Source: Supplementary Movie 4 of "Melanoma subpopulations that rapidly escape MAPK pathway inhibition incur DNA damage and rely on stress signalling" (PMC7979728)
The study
The authors follow single BRAF-V600E melanoma cells by time-lapse microscopy before and during treatment with inhibitors of the MAPK pathway, and ask how individual cells respond.

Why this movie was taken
It compares single drugs with their combination in the human melanoma line WM278. The cells stably express H2B-mIFP (nuclei) and the CDK2 activity sensor DHB-mCherry; the grey signal shown is taken to be DHB-mCherry, though the caption does not name the channel. CDK2 activity is read as the cytoplasmic-to-nuclear ratio of the sensor: mainly nuclear signal means low activity, mainly cytoplasmic signal means high activity. Four panels: A (top left) untreated; B (top right) 1 µM dabrafenib, a BRAF inhibitor; C (bottom left) 10 nM trametinib, a MEK1/2 inhibitor; D (bottom right) both. One frame per 15 min, 10x objective; the printed clock runs from -17.75 to 96.00 h. A flash marks drug addition; imaging also paused at 48 h for drug refreshment. Scale not stated.

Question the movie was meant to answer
How do CDK2 activity and cell division in individual cells behave over time without drug, with each drug alone, and with both together?

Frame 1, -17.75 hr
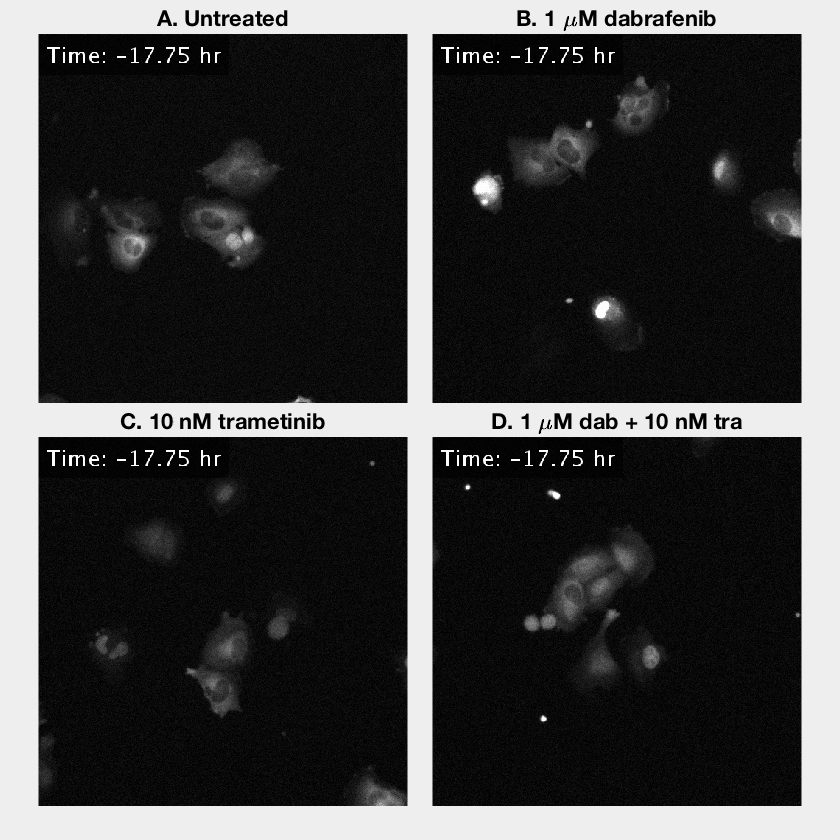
These WM278 melanoma cells are driven by BRAF-V600E, which signals without needing growth factor: it activates MEK1/2, MEK activates ERK, and ERK is known to induce cyclin D. Cyclin D-CDK4/6 then helps inactivate Rb and release E2F, which raises cyclin E and so CDK2 activity, committing the cell to S phase. CDK2 phosphorylates DHB-mCherry and drives it out of the nucleus; newborn or quiescent cells keep it inside. Dabrafenib blocks this pathway at BRAF and trametinib one step below, so the experiment asks whether cutting it at one or two points silences CDK2 in every cell, and for how long.

No drug is present yet, so all four panels are baselines, and the cells are at mixed cell-cycle stages. Several untreated-panel cells have dark nuclei inside brighter cytoplasm, meaning high CDK2 activity; similar cells appear in the other panels. Others hold the sensor in the nucleus, clearly so in one cell of the future combination panel, meaning low CDK2. The paired bright round bodies in the untreated and combination panels could be newly divided daughters or rounded, dying cells; one frame cannot decide. One cell destined for dabrafenib seems to have several nuclei or a lobed one, perhaps from an earlier failed division. Overall brightness differs mostly with sensor expression or rounding, so only the ratio reports activity.

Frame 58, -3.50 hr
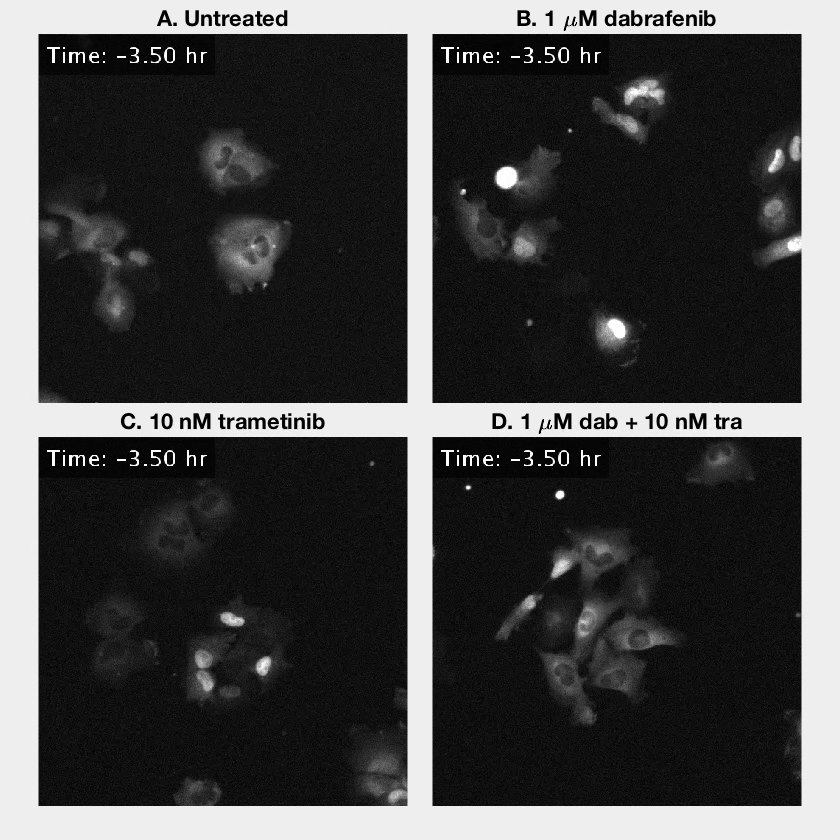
With BRAF-MEK-ERK signalling still intact, the melanoma cells are cycling, and each division resets CDK2. In the untreated panel a cell rounded up, then gave two daughters with the sensor in their nuclei; over the following hours it spread back into the cytoplasm, so CDK2 was rising again. Where trametinib will be added, the central pair with mostly cytoplasmic sensor has become a cluster with bright nuclei, probably their newborn daughters. The future combination panel has gained cells, many with dark nuclei, and two slim nuclear-sensor cells joined by a thin strand look freshly divided.

The multinucleate cell destined for dabrafenib also appears to have divided, and one product still has lobed nuclei, so its abnormality did not block mitosis. Its lower neighbour, by contrast, held the sensor in the nucleus at every time sampled, probably spontaneously quiescent. Low CDK2 thus exists before any drug, so a drug effect must show as fewer re-entries, not merely some nuclear-sensor cells.

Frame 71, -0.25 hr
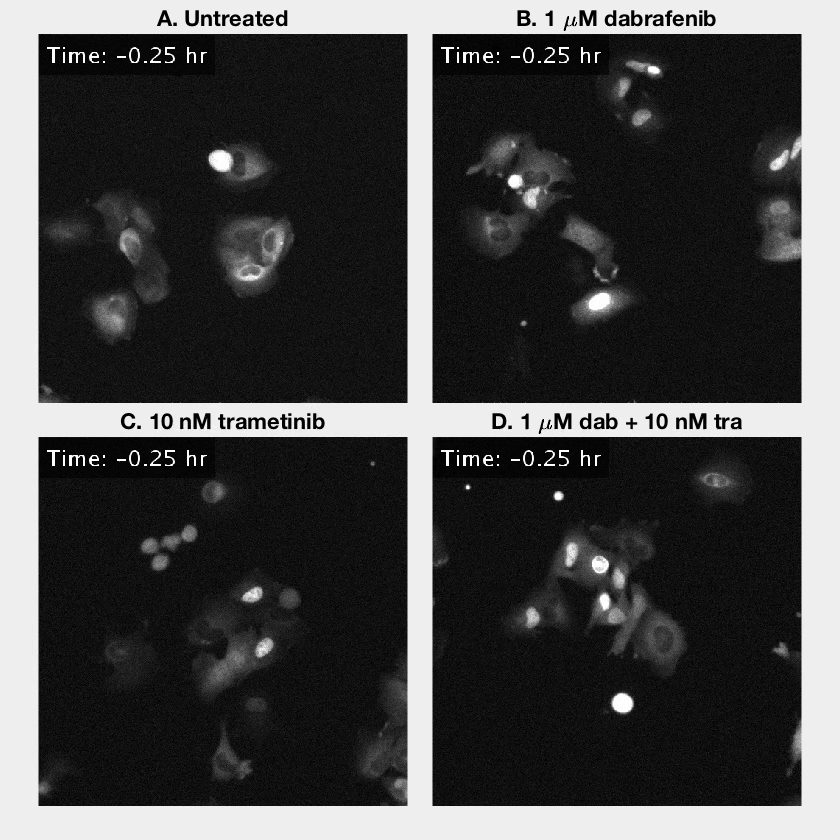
In the last hours before drug, mitogenic drive still carries WM278 cells into mitosis. In the dabrafenib panel a rounded cell split into two bright daughters. In the combination panel neighbouring cells rounded and at least one divided, leaving several nuclear-sensor cells, probably newborns with reset CDK2. Another cell there has just rounded, probably entering mitosis. In the trametinib panel high-CDK2 cells gave four round bodies within about half an hour, most simply two near-synchronous divisions, perhaps of sisters. An untreated cell has also rounded up beside its neighbour.

Re-entry continues too: one cell in the dabrafenib panel lost its nuclear enrichment as it migrated, so CDK2 was probably rising, while the spontaneously low-CDK2 cell kept its sensor nuclear. The supposedly multinucleate group has separated into distinct nuclei, so it may have been touching cells.

Drug will thus meet newborn, committed and quiescent cells. In other cells, those already committed usually finish their cycle, so early divisions after addition would not mean resistance.

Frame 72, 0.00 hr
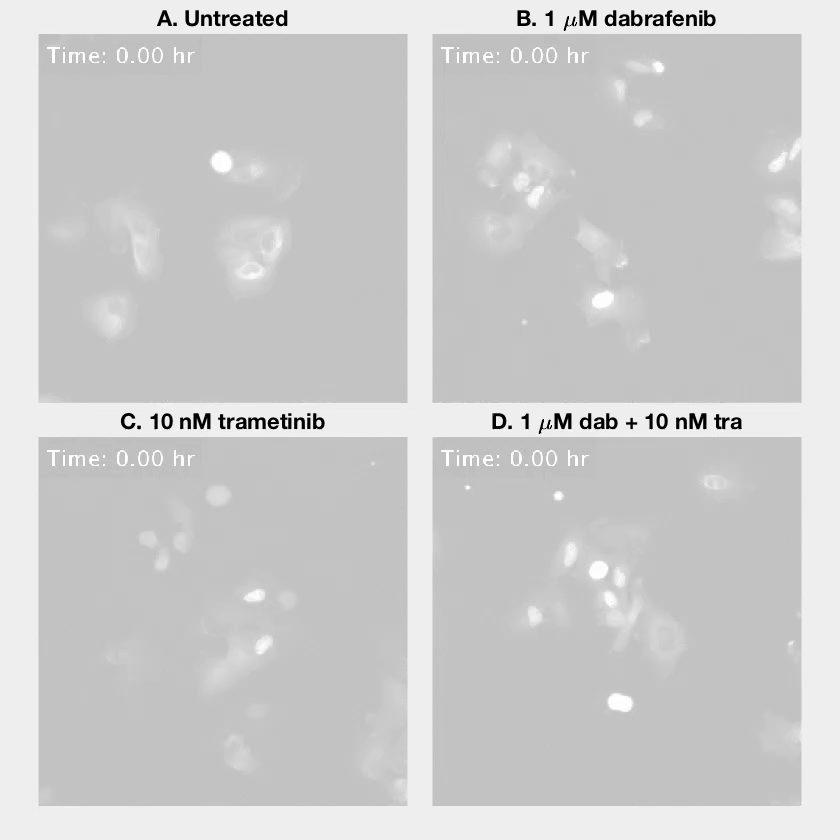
The inhibitors have just been added, and the cells are still carrying out decisions made under intact BRAF-MEK-ERK signalling. In the combination panel, the isolated round cell has become two-lobed, consistent with late anaphase or cytokinesis, which supports mitosis rather than death. In the cluster above it, a cell with mottled, ring-like signal is now a larger, evenly bright disc, probably rounding into mitosis as its nuclear envelope breaks down and the sensor mixes. Mitosis runs on CDK1-cyclin B already built up, so neither event tests the drugs.

In the trametinib panel, the four round bodies are separating and some are re-spreading with the sensor in their nuclei, supporting two near-synchronous divisions. The quiescent-looking cell in the dabrafenib panel keeps its sensor nuclear, while the untreated round cell has not visibly divided.

In other BRAF-mutant cells, ERK activity falls within minutes of inhibition, but cyclin D loss and CDK2 silencing take hours. The marker flash also flattens contrast, so faint cytoplasm should not be read as a drug effect.

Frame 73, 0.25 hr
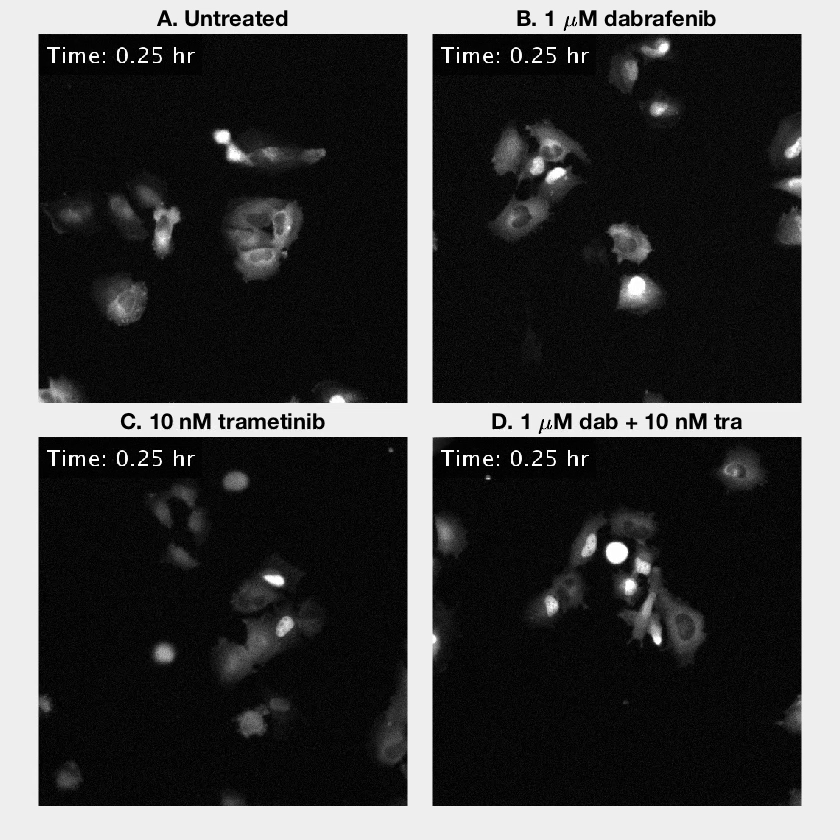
The drugs have had little time to act, so these cells still express their pre-drug commitments. The untreated round cell has split into two compact bodies, one already pulling out into a wedge, confirming it was in mitosis. In the combination panel the rounded cluster cell remains an undivided disc, consistent with prolonged mitosis, though not proof of it.

The two-lobed cell below it has vanished, leaving no daughters. Dividing cells hold the dish only weakly, so the medium change probably washed it away; disintegration this fast is less likely. A round cell newly seen in the trametinib panel may have settled from elsewhere or rounded up in place. Small field shifts in all panels fit handling of the plate.

The four trametinib-panel bodies have re-spread into separate cells, supporting two divisions. Dark nuclei persist in both the dabrafenib and combination panels, so CDK2 has not collapsed; the quiescent dabrafenib-panel cell stays nuclear.

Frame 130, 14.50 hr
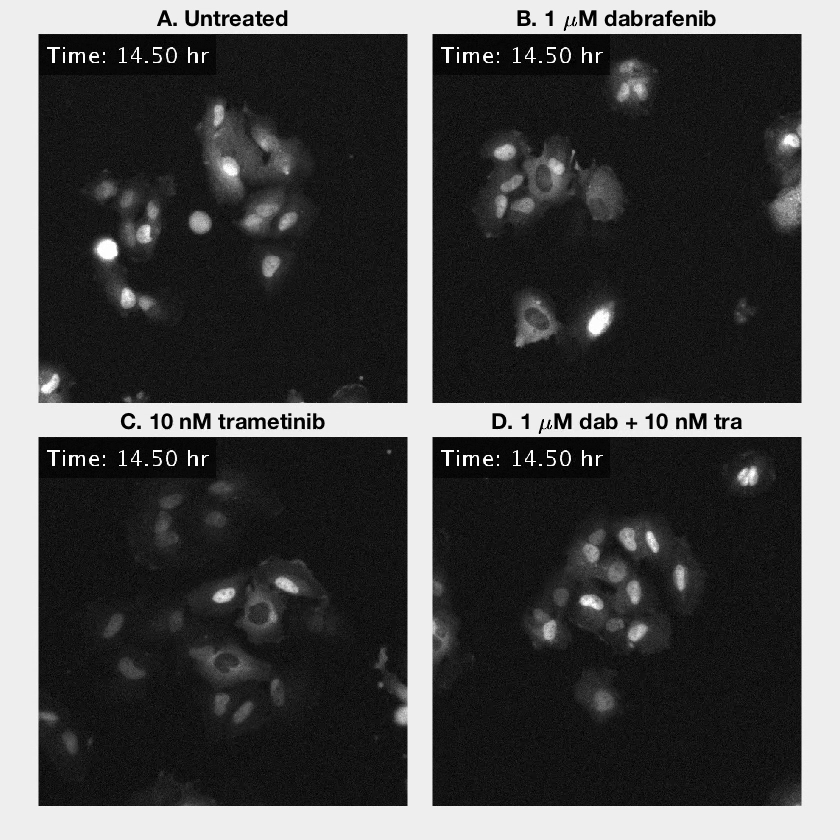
The drugs have now had hours to act, and most cells finish the cycle they had begun while their daughters stay at low CDK2. In the combination panel, the cluster's disc and a cell apart from it each split by 1.5 h; the large dark-nucleus cell rounded by 3.75 h and divided near 5 h. By 14.5 h nearly the whole cluster holds DHB in its nuclei. Without ERK, newborns probably fail to rebuild cyclin D, so Rb keeps cyclin E off; one edge cell still shows high CDK2.

Single drugs leave more exceptions. Several cells divided within about 4 h under each, but two clearly dark nuclei remain in each panel. In MCF-10A cells CDK2 activity can outlast lost mitogen signalling by about 15 h (PMC10338338), so these may be slowly completing S/G2. One more dabrafenib cell is harder to explain that way: born 3 h before drug, it kept DHB nuclear until about 4.5 h, then lost that contrast within an hour. Its CDK2 probably rose under drug.

Untreated cells keep rounding and dividing, yet most of their nuclei are also bright now, probably because many are newborn. Nuclear sensor alone is therefore not yet proof of drug arrest; later re-entry must separate the panels.

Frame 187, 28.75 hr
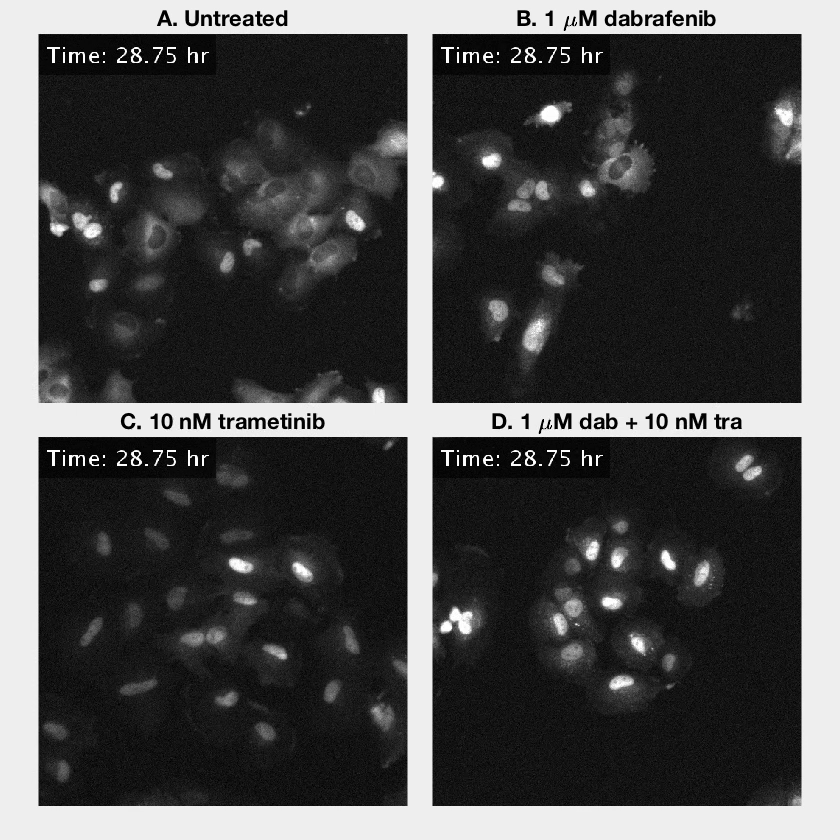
By a day on drug the conditions are separating by whether daughters rebuild CDK2 activity. Untreated WM278 cells do: many that held DHB in the nucleus at 14.5 h now have dark nuclei in brighter cytoplasm, alongside bright-nucleus newborn-looking cells, so their earlier low-CDK2 state was largely a transient post-mitotic phase.

Under trametinib, the two high-CDK2 cells divided, the lower at about 15.5 h and the upper by 16.5 h, leaving nuclear-sensor daughters. No clear high-CDK2 cell remains, fitting cyclin D loss downstream of MEK. In the combination, the high-CDK2 edge cell brightened and became two stacked bodies at 18.5-19 h, probably a late division partly out of view. The cluster stays nuclear; compact bright bodies now press against a spread, nuclear-sensor cell at that edge, perhaps fragments of a dying neighbour.

Dabrafenib leaks more. The high-CDK2 cell beside the quiescent one rounded near 19.5 h and gave low-CDK2 daughters. A second high-CDK2 cell rounded at 26.25 h, stayed a disc for over 2 h and is only now changing shape. The cell born just before drug has clearly excluded DHB since about 17 h: its CDK2 climbed from low to high during treatment, though it may have been primed to do so beforehand.

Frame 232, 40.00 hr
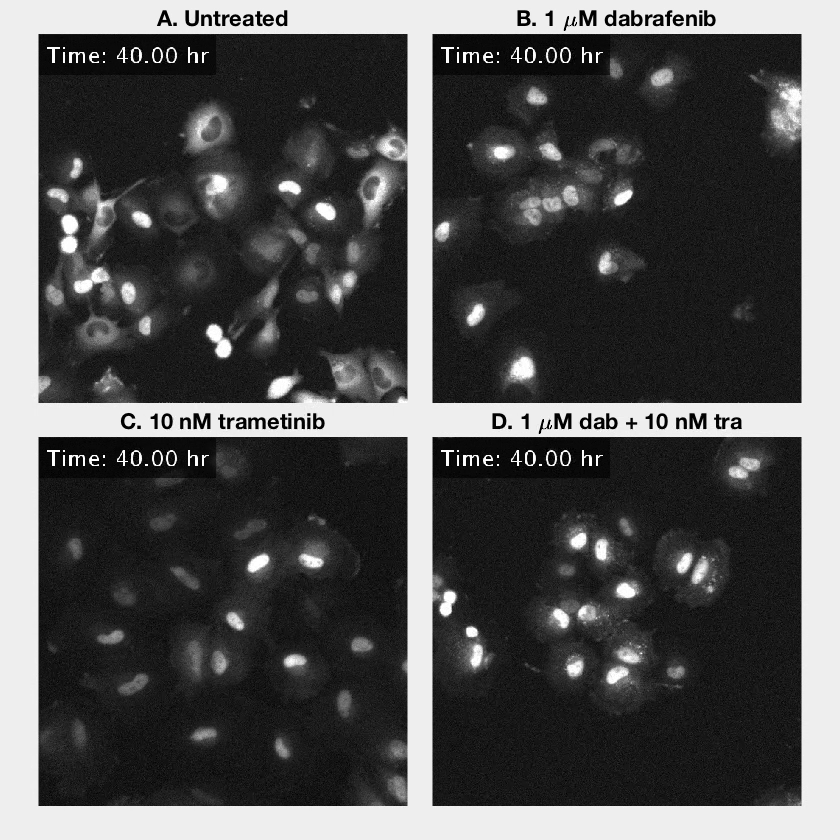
Untreated cells have now gone through CDK2 build-up into mitosis and back to reset. Through the early and mid thirties many excluded DHB from their nuclei; bright round cells followed at 36-38 h, and by 40 h compact paired bodies, probably newborn daughters, sit among high-CDK2 neighbours. Mitogenic signalling is thus renewing the cycle.

One dabrafenib cell has completed a cycle it built up under drug. The cell born just before treatment still excluded DHB at 34.5 h, became a disc at 34.75 h, showed two lobes at 35.5 h and separated into two cells by 36.25 h; both daughters held DHB in the nucleus from about 37.5 h. That is far beyond the roughly 15 h for which CDK2 activity outlasts mitogen-signalling loss in MCF-10A cells (PMC10338338), so sustained signalling under dabrafenib is likelier than leftover commitment. The earlier disc also gave two cells with reset CDK2. The crescent of dim signal nearby belongs to the multinucleate-looking group that drifted there. No clear high-CDK2 cell is now left in this panel.

Trametinib and combination cells stay nuclear without clear mitoses, fitting sustained G1-like arrest. At the combination panel's edge, compact bright bodies persist after hours, favouring dying fragments over normal daughters, beside one spread nuclear-sensor cell.

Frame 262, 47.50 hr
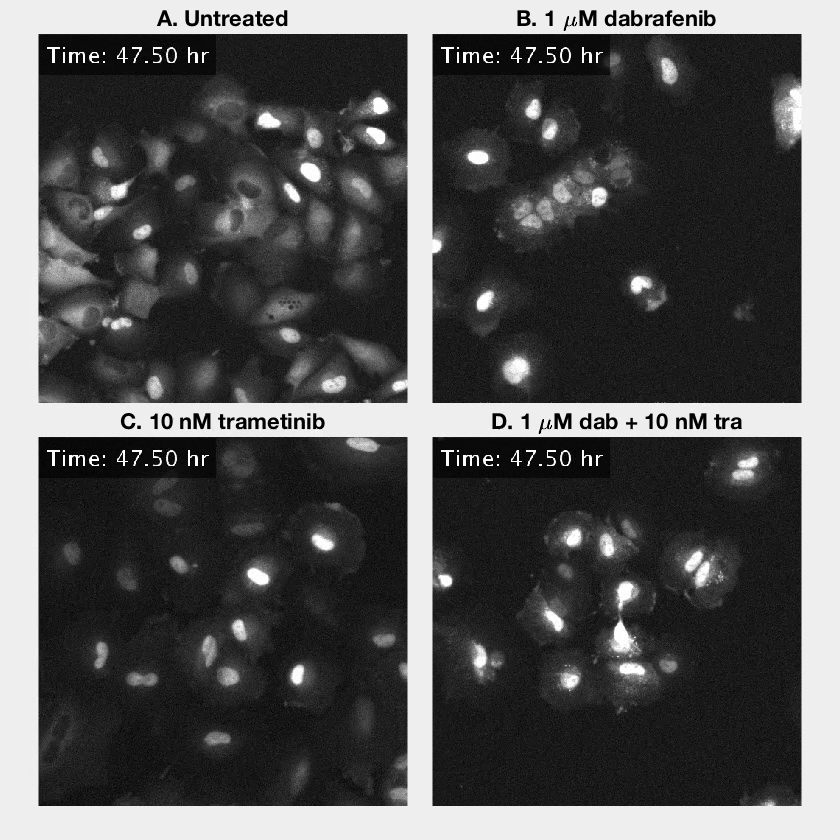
Without drug, WM278 cells keep converting CDK2 build-up into division. One untreated cell excluded DHB from its nucleus, rounded into a uniform disc by 43.75 h, and by 45 h its place held bright, nuclear-sensor cells, probably its daughters. Bright paired bodies from 40-41 h have re-spread and the population is denser. Beside them, a very large cell, or two touching cells, shows two dark nuclei, so CDK2 is high there.

The dabrafenib and combination cells remain mostly nuclear, without clear mitoses. In the combination cluster, two bright cells joined by a strand resemble cytokinesis, but both were probably already present and nuclei have not increased, favouring contact or a stretched process. Several compact edge bodies have gone, still fitting dying fragments.

Trametinib is probably leaking. A faint cell near the edge still held DHB in its nucleus at about 40 h; by 42.5 h its place shows two sensor-excluding nuclei, probably because a second cell has joined it. A spread cell across the panel kept DHB nuclear until about 45.75 h and has since lost most of that contrast without moving away. Cyclin D-CDK4/6 signalling may be returning in both, perhaps through ERK reactivation, but the first may include an immigrant and the second has not yet become sensor-excluding.

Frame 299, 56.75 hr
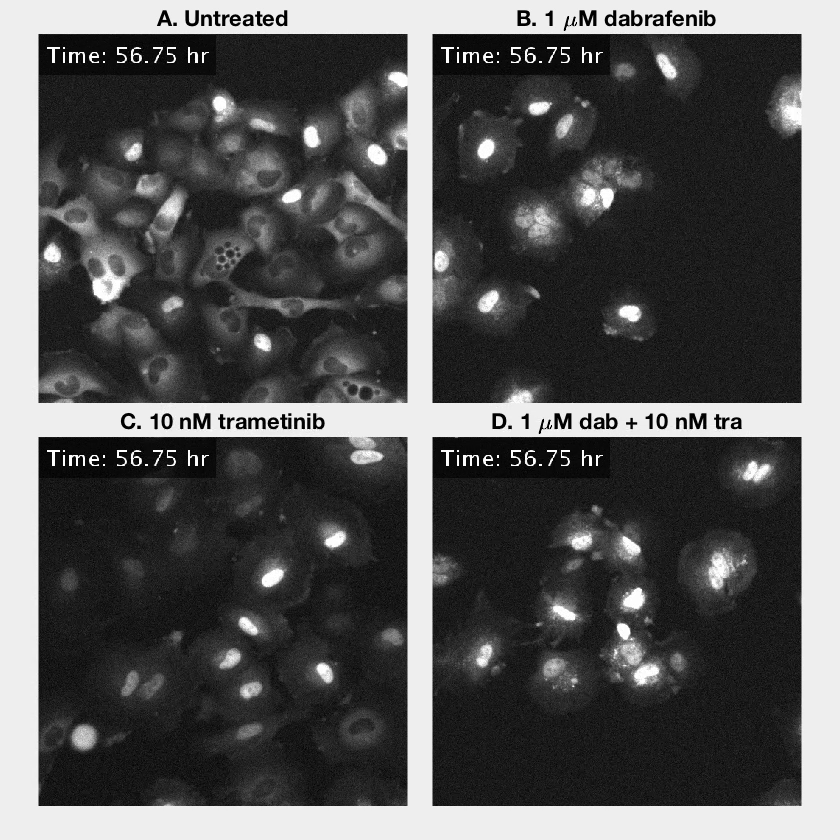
Some trametinib-treated cells have now rebuilt CDK2 activity, and one is probably entering mitosis. The faint patch that emptied its nuclei near 42.5 h was two touching cells: one rounded into a uniform disc at 56.25-56.75 h while the other still excludes DHB beside it, though no daughters are visible yet. Across the panel, the resident cell that lost nuclear contrast at 46-48 h showed a bright rim around its nucleus by 51 h and a clearly dark nucleus from about 53 h. Because it stayed in view throughout, this is re-entry from low CDK2 under drug rather than immigration, perhaps through partial ERK reactivation. The change began just before the 48 h refreshment, so drug depletion could have helped start it, but fresh drug did not reverse it.

Dabrafenib and combination cells remain nuclear without clear mitoses. The combination strand disappeared without added nuclei, supporting stretched contact over cytokinesis.

Many untreated cells have moved to high CDK2. The large patch there was two cells: one rounded by 52.25 h, the other stayed spread. A neighbour's cluster of dark compartments enlarged; these could be vacuoles or sensor-excluding micronuclei.

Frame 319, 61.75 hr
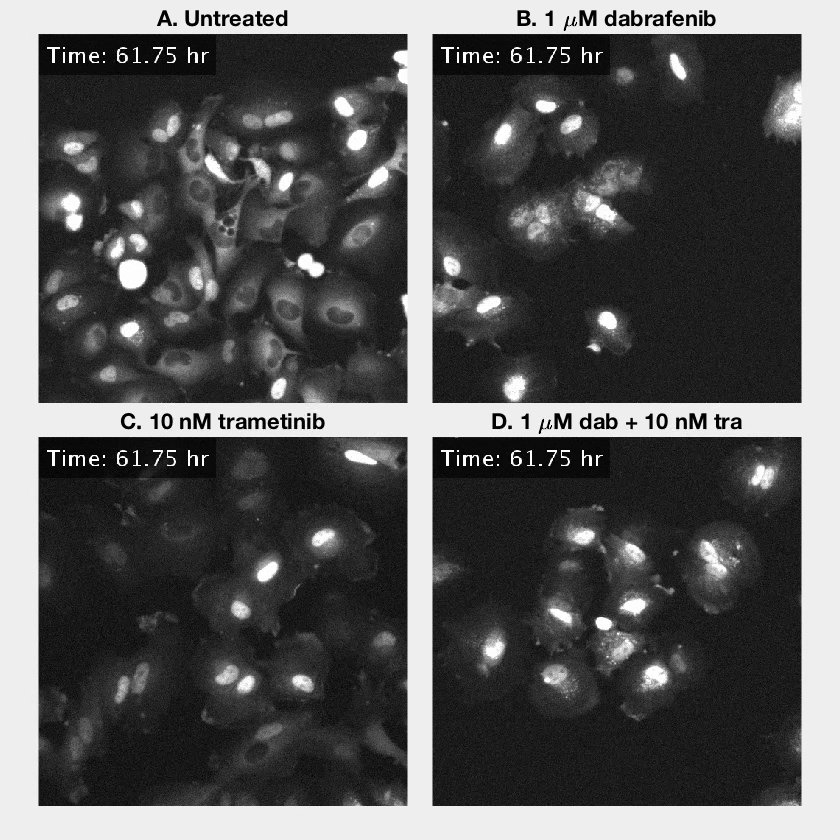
Under trametinib, the CDK2 that some cells rebuilt is carrying them through mitosis, so escape reaches division. The disc seen at 56.75 h split in two at 57 h, and two faint nuclei holding DHB had formed there by about 60 h; its high-CDK2 neighbour apparently rounded at the border near 59 h and became two bodies by 59.5 h. Across the panel, the resident cell followed from low CDK2 kept its nucleus dark until 60 h, was a disc at 60.75-61 h, and by 61.5 h had given way to spreading, wedge-like cell bodies, which indicates division. Another spread cell still clearly excludes DHB.

Resolved dabrafenib and combination cells remain nuclear without clear mitoses, so low CDK2 persists there.

Untreated high-CDK2 cells passed through a burst of mitoses: discs became touching pairs, and many newborn-looking cells now hold DHB in their nuclei. One bright cell with two sensor-excluding nuclei rounded by 61.75 h, so binucleation probably did not block mitotic entry. Its neighbour's round compartments are darker than nearby nuclei, favouring vacuoles over micronuclei.

